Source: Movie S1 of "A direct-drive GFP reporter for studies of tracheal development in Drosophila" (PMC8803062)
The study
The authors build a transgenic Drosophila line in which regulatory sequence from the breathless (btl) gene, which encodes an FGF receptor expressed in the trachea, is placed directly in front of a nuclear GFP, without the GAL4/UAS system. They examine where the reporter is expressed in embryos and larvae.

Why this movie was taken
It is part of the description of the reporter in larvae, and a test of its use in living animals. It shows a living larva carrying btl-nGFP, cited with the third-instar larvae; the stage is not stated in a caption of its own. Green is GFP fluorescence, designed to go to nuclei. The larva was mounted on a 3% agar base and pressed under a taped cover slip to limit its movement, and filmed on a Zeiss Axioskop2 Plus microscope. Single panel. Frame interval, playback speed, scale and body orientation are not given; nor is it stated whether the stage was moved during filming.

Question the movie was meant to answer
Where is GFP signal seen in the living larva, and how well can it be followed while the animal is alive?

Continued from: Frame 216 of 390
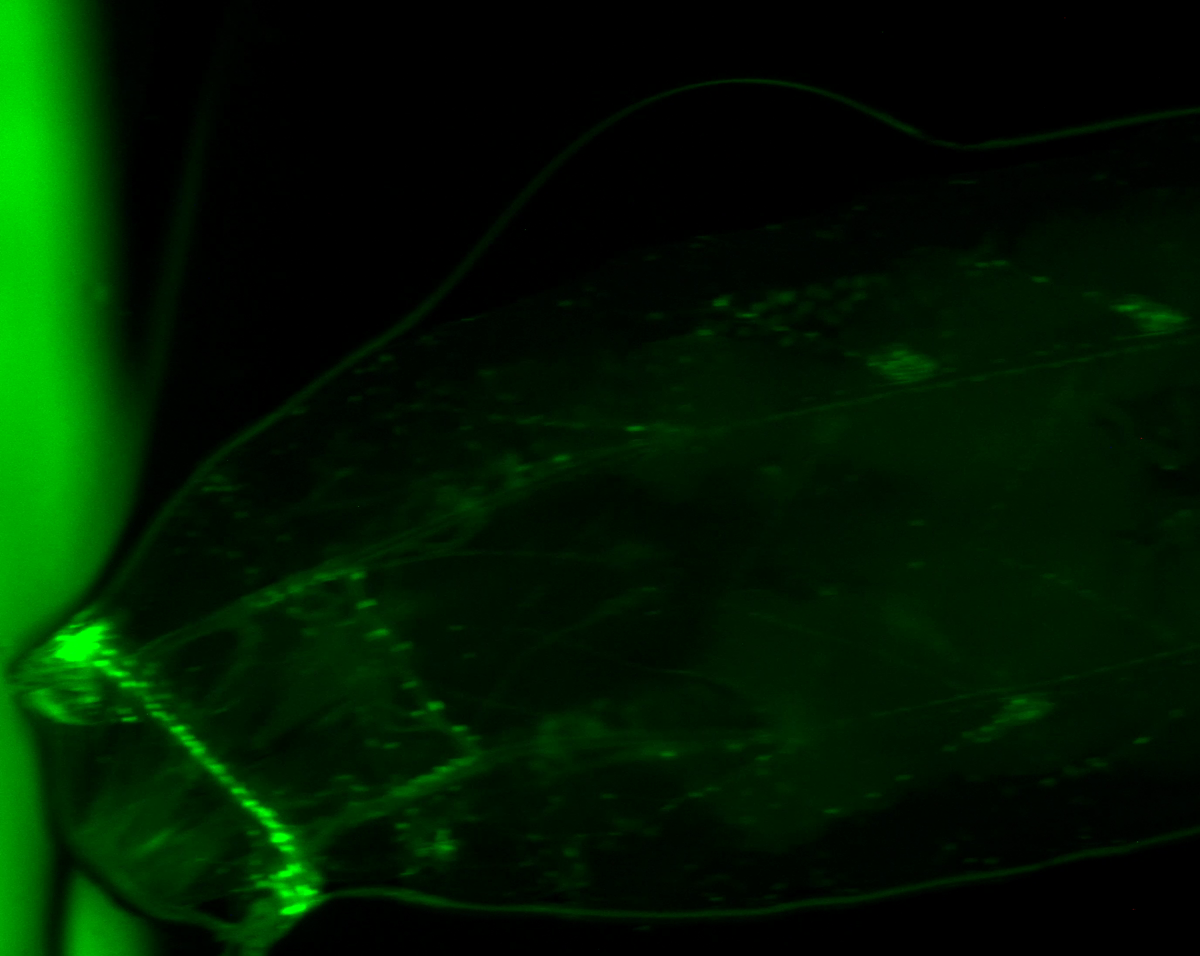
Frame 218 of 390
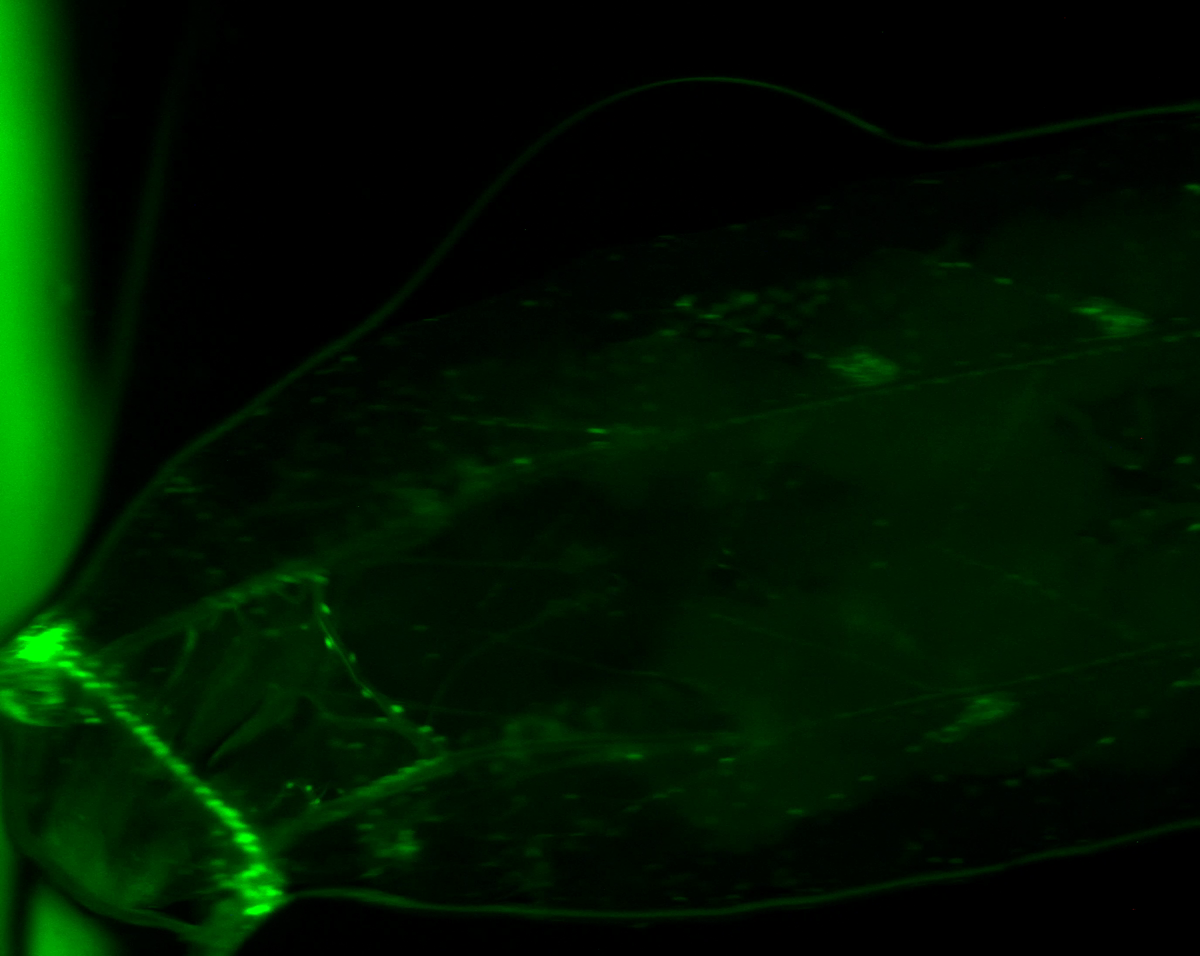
The front end's sideways bend has stopped, while its internal tissues have started to move. The flank clusters, the compact nuclear groups and the mount edge now shift almost equally, so the rest is stage or mount movement, and the nuclear band stays a narrow, straight file. Against this shared shift, the middle of the transverse tube (probable cerebral anastomosis) surges headward, mainly in the first step, and keeps its bow in the second, with nuclear order intact.

In the second step, nuclei elsewhere streak but those of the tube and nearby curled tracheae stay sharp. For that exposure the tube was probably nearly still in the image, lagging the carried body, perhaps as its surge ended or recoil began. The pale tissue edge attached beside the tube also seems displaced headward, so pharynx or brain may be pulling the tube through its fine branches. This second bowing, like that at frame 181, favours repeated head-muscle action over passive slack, though the sharper outlines also involve some focus change.

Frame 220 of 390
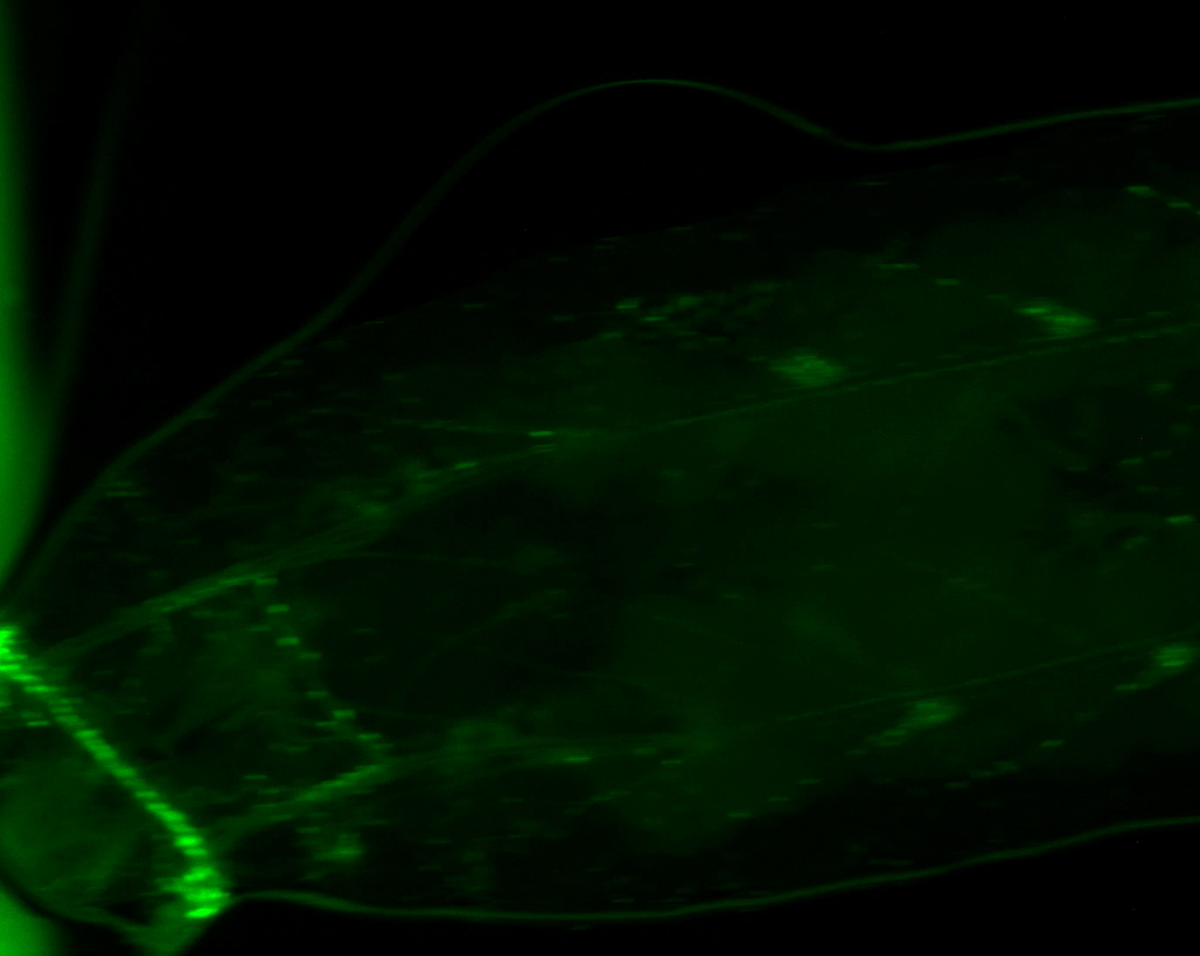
The larva's internal front-end tissues are starting to recoil while the body wall holds its bend. The inner flank cluster and the compact groups in both body halves travel almost equally with the stage or mount, faster in the second step, and the nuclear band keeps its angle.

Against this shift, the middle of the transverse tube and the thin curled tracheae lag tailward, almost entirely in the first step. The tube's bow toward the head partly flattens, with its nuclei still in order. In the second step the tube moves with its trunk junctions, so the recoil has paused incomplete. Lagging tube and curled branches together suggest that retracting pharynx or brain draws both through their attachments; elastic recoil of the tube alone would not so easily move the branches. This supports the frame 218 reading that recoil was beginning.

The tube's nuclei now streak like those elsewhere, as expected once it moves with the body, and the curled tracheae and probable cephalopharyngeal streaks fade through motion or focus.

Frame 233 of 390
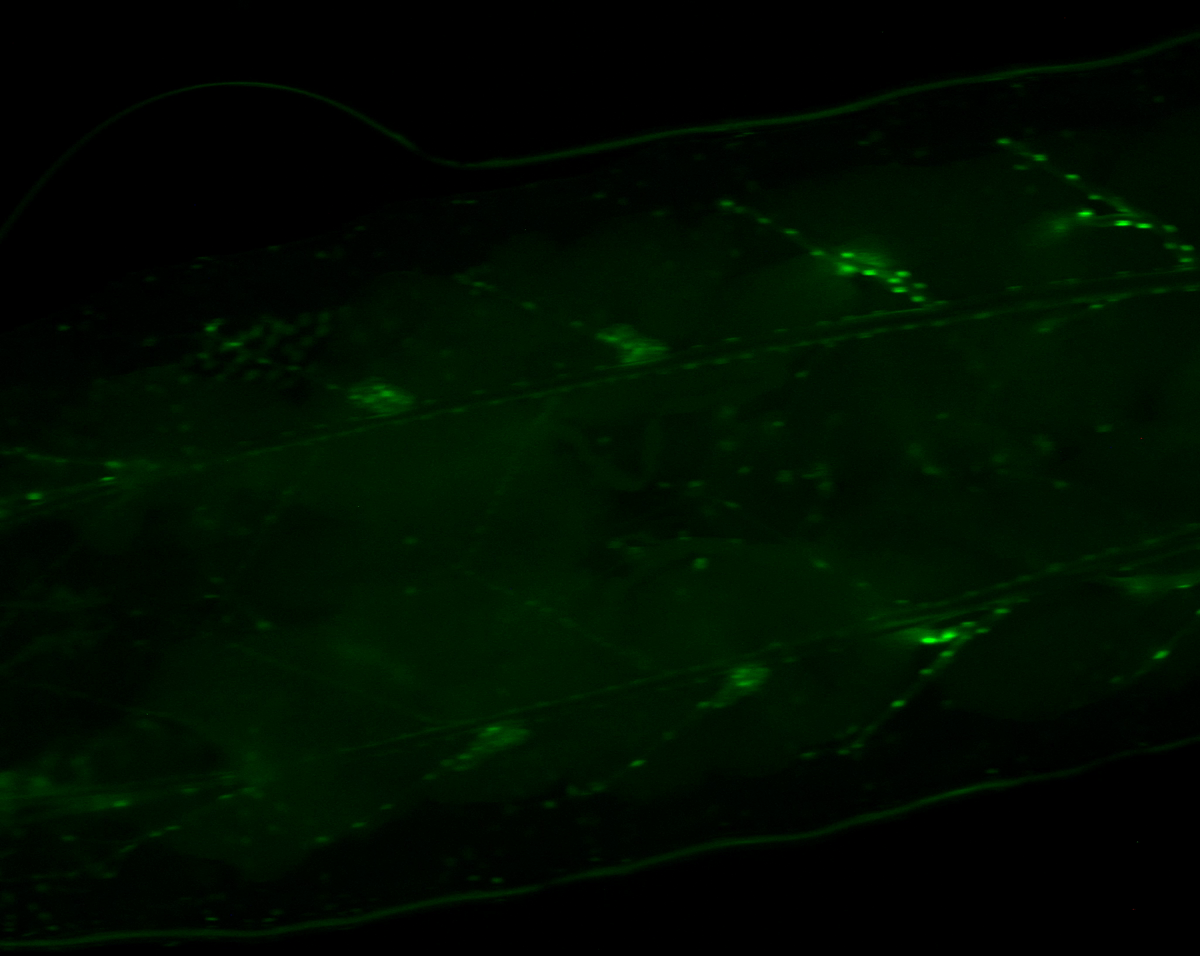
The larva's body wall holds still while its front-end organs tug once more on the transverse tube. The compact nuclear groups travel together headward, with spacing between segments almost unchanged, so this is stage or mount movement rather than peristalsis; it slows in the second half.

Early on, the tube's middle bows headward again relative to its trunk junctions, more deeply than before, and the tube is still bowed as it leaves the field. Its nuclei stay in order. The recoil at frame 220 was therefore only a pause, and the renewed bow fits repeated pharyngeal or brain movement, though no recoil from it can be seen. Thin, curved tracheae with few visible nuclei extend tailward near the tube junctions and could supply the brain or foregut.

Tailward, the branches carry larger, brighter, well-spaced nuclei, while the two segments nearer the head have compact groups with dimmer files. This suggests regional reporter differences, though focus contributes. Slower carriage also sharpens the trunk nuclei. Scattered nuclei between the trunks may lie on gut tracheae, but their tissue is unclear.

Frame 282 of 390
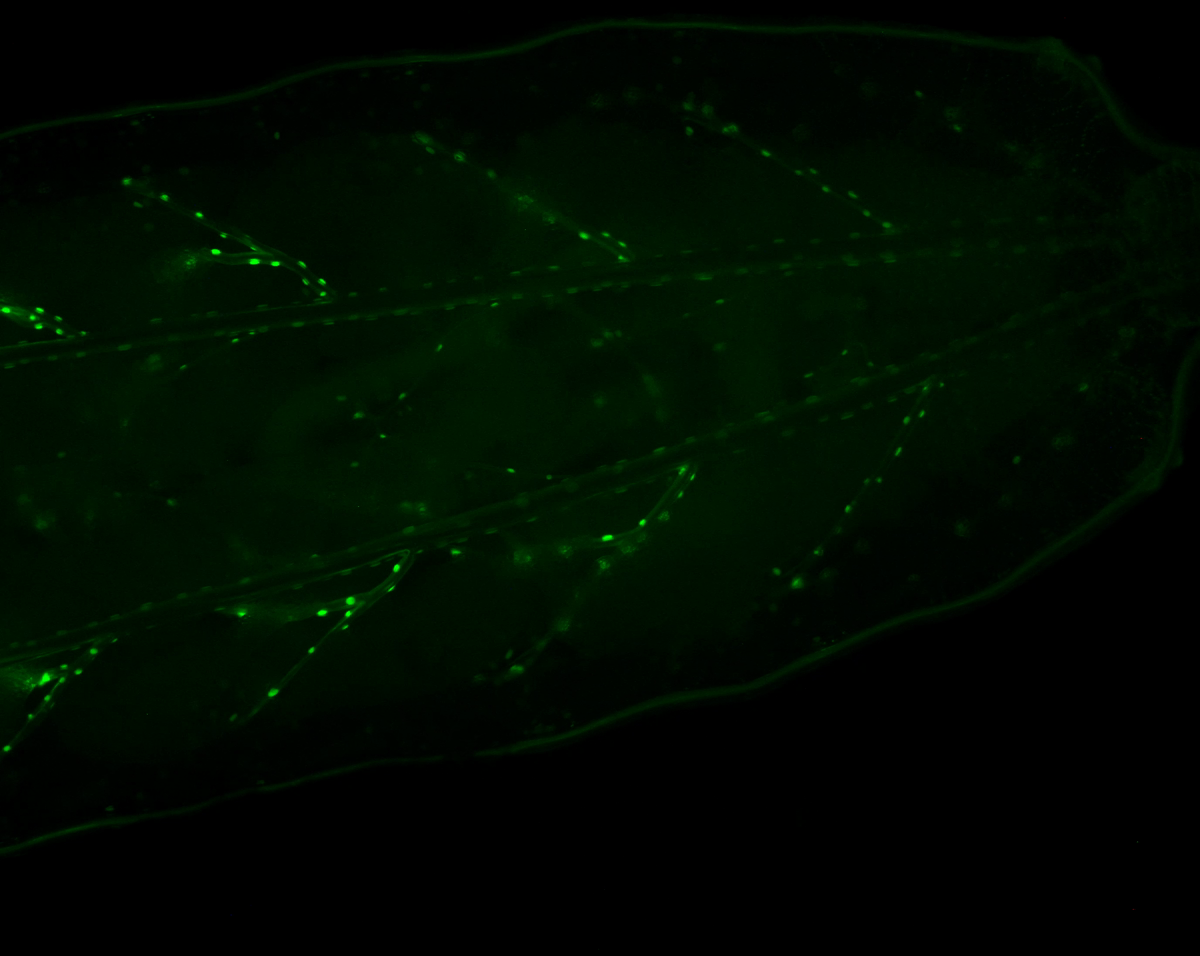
The larva's body wall is at rest while stage or mount movement brings its tail end into view. Branches, trunks and cuticle slide headward together, fastest midway when nuclei streak, then stop for the last third. Spacing between branches hardly changes, so no peristaltic wave accompanies the travel.

The two trunks converge toward the blunt, creased tail, where they fade. The posterior spiracles, the main air inlets in third-instar larvae, should lie at the tail tip, which is still just outside the field. The tail margin in view has no bright nuclear band like the one at the neck, which supports the body orientation.

Before leaving view, the compact groups resolve into many small, packed nuclei. In other work, spiracular-branch tracheoblasts sit in all abdominal tracheal segments from Tr4 to Tr9, but only those of Tr4 and Tr5 proliferate in the third instar (PMC7050688). Large groups in just two adjacent segments would fit that and strengthen the tracheoblast reading. Tailward branches instead carry well-spaced nuclei and several fork, one limb running to body wall and another headward into haze, probably deeper tissue. With the animal still, single trunk and branch nuclei are easily followed, while scattered nuclei between the trunks shift slightly, perhaps with gut movement or focus.

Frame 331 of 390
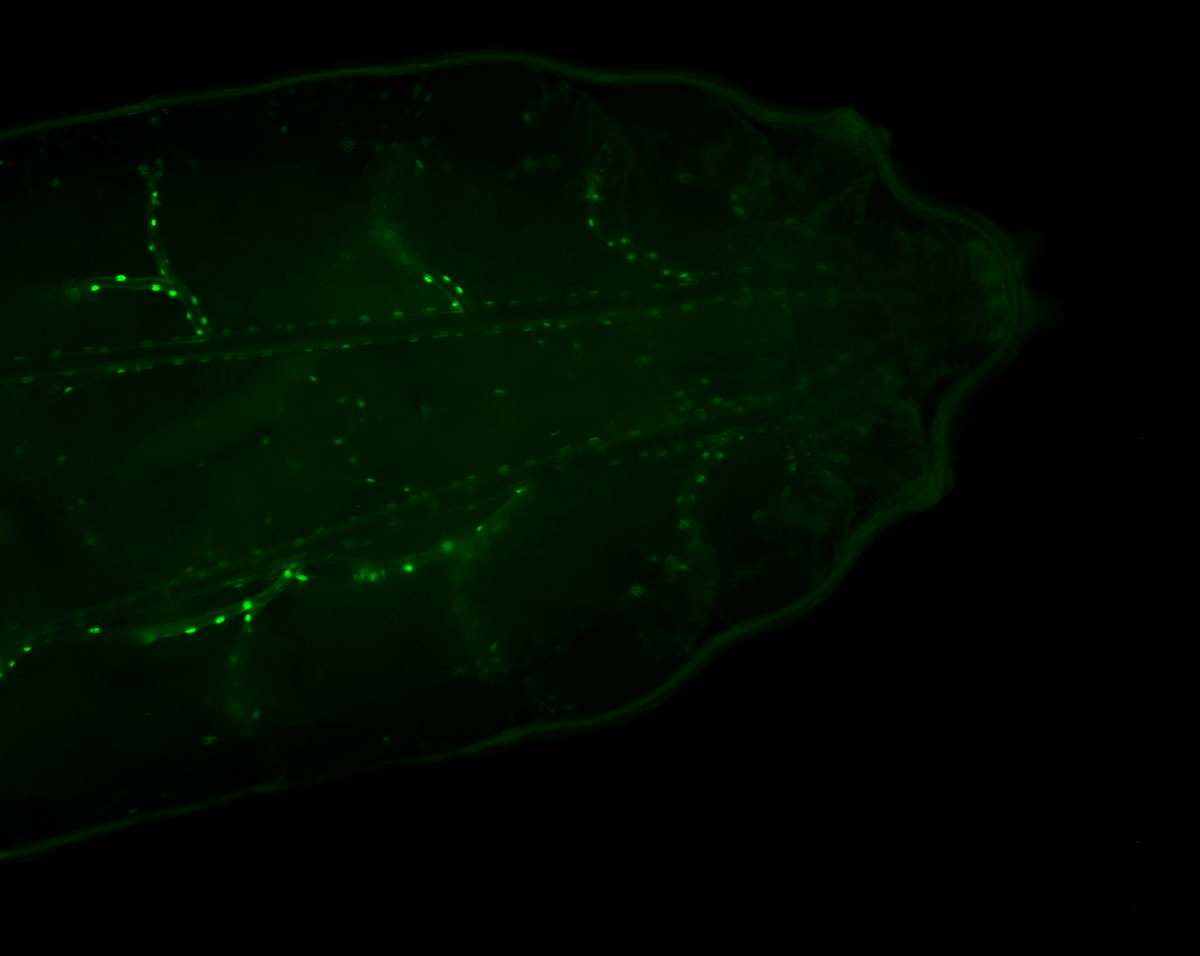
The larva's tail is contracting and being pulled headward, probably starting a forward peristaltic wave. After a long rest, the tail end folds inward, the flanks beside it become scalloped and the shift quickens. Movement fades toward the head: the tail-most branch bases travel furthest and spacing between bases shrinks, while the more anterior flanks stay put. This gradient argues against stage movement and supports the body orientation.

Most branch far ends lag behind their bases, so the branches swing upright. The trunks slide ahead of the body wall, just as they did before the second wave. In other work, forward crawling includes a pistoning phase, between body-wall waves, in which tail contraction and head extension carry the body's centre of mass forward (PMC10409504); a shift of trunks and gut fits this. The forked branches agree: their headward limbs and the nuclei between the trunks travel with the trunks, while their flank-directed limbs hold outer position, suggesting visceral and body-wall attachments respectively.

The trunks shorten without obvious buckling. A projection at the tail tip is probably the posterior spiracles, and a bright patch inside the tip could be spiracular tissue carrying the reporter, though its nuclei are not resolved. Some branch nuclei blur as their tissue leaves focus.

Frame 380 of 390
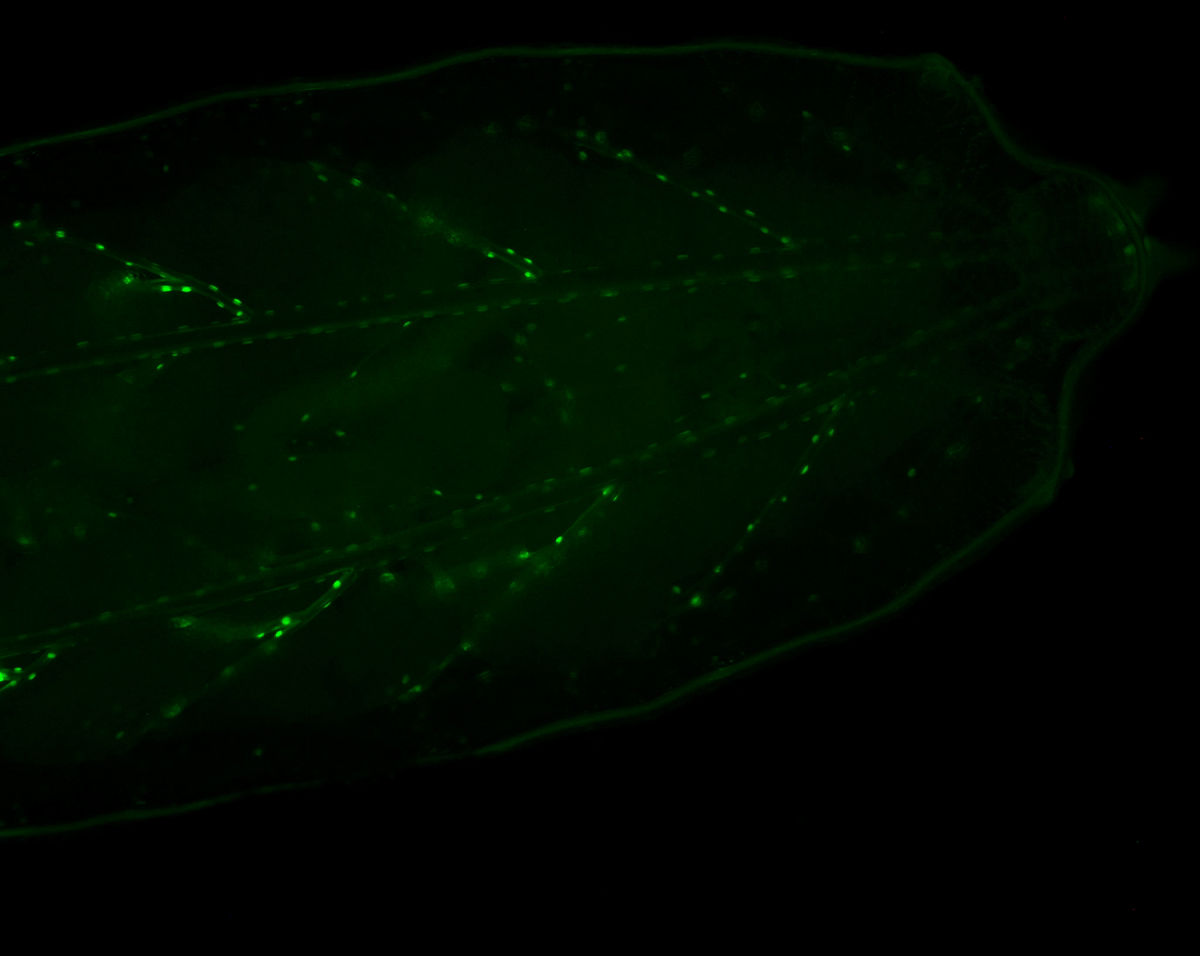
The larva's body wall is now carrying a forward peristaltic wave headward, while its tail springs back. After little early change, the tail re-extends quickly, its scalloped flanks smooth out, and spacing between branch bases widens as the trunks slide tailward. The more anterior branches' far ends then swing headward in turn, from tail toward head, and a shallow flank constriction travels the same way. This supports frame 331's reading of a wave led by trunks and gut. The tail's return suggests that the pressed larva gains little traction.

Trunk and body wall thus move in opposite directions, pulling the lateral branches straight and oblique. At the forks, headward limbs follow the trunks while flank limbs swing past them, strengthening the visceral versus body-wall distinction. Between the trunks, a file of nuclei is drawn into a headward-pointing V, as expected of joined dorsal branches anchored to dorsal body wall. Nuclear order persists throughout.

Two projections at the tail are probably the paired posterior spiracles.

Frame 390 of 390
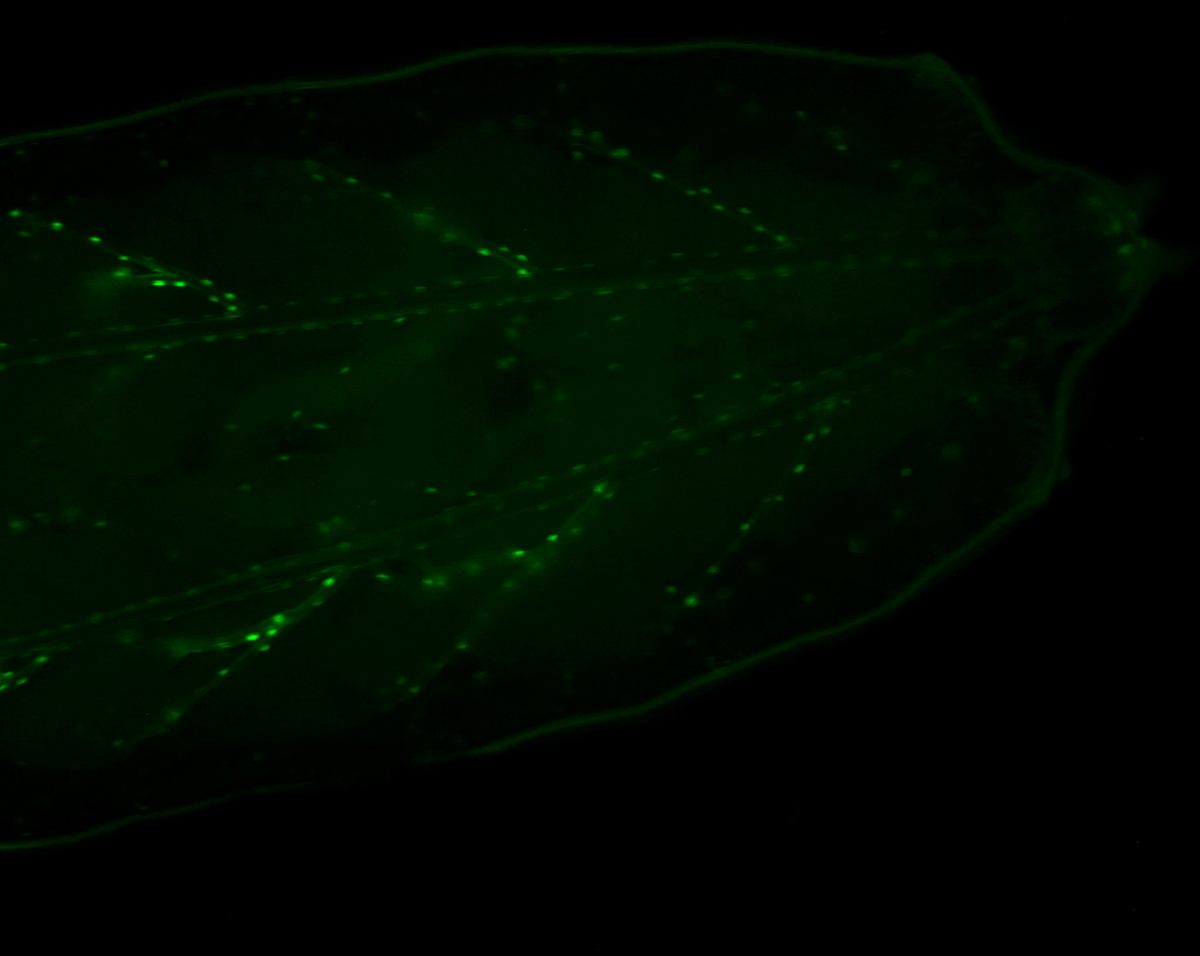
The larva's tail half is settling after the forward wave, with the segments nearer the head relaxing. Their flanks ease gradually outward on both sides while the tail-ward outline hardly changes, so the shallow constriction has probably moved on headward and let these segments refill with body fluid. The trunk on one side moves slightly outward with its flank and the other stays nearly in place, so the trunks spread slightly.

Spacing between branch bases stays almost constant, so the trunks neither lengthen nor start another headward slide. In the very last step, trunks, branch ends, tail corners and probable spiracles all shift headward by the same small amount, which is stage or mount movement.

The branches remain oblique with their nuclei in order, but the V-shaped file has become hard to follow, and some forked limbs blur, probably through focus. At rest, trunk and branch nuclei can be tracked individually, while deeper nuclei remain less reliable.

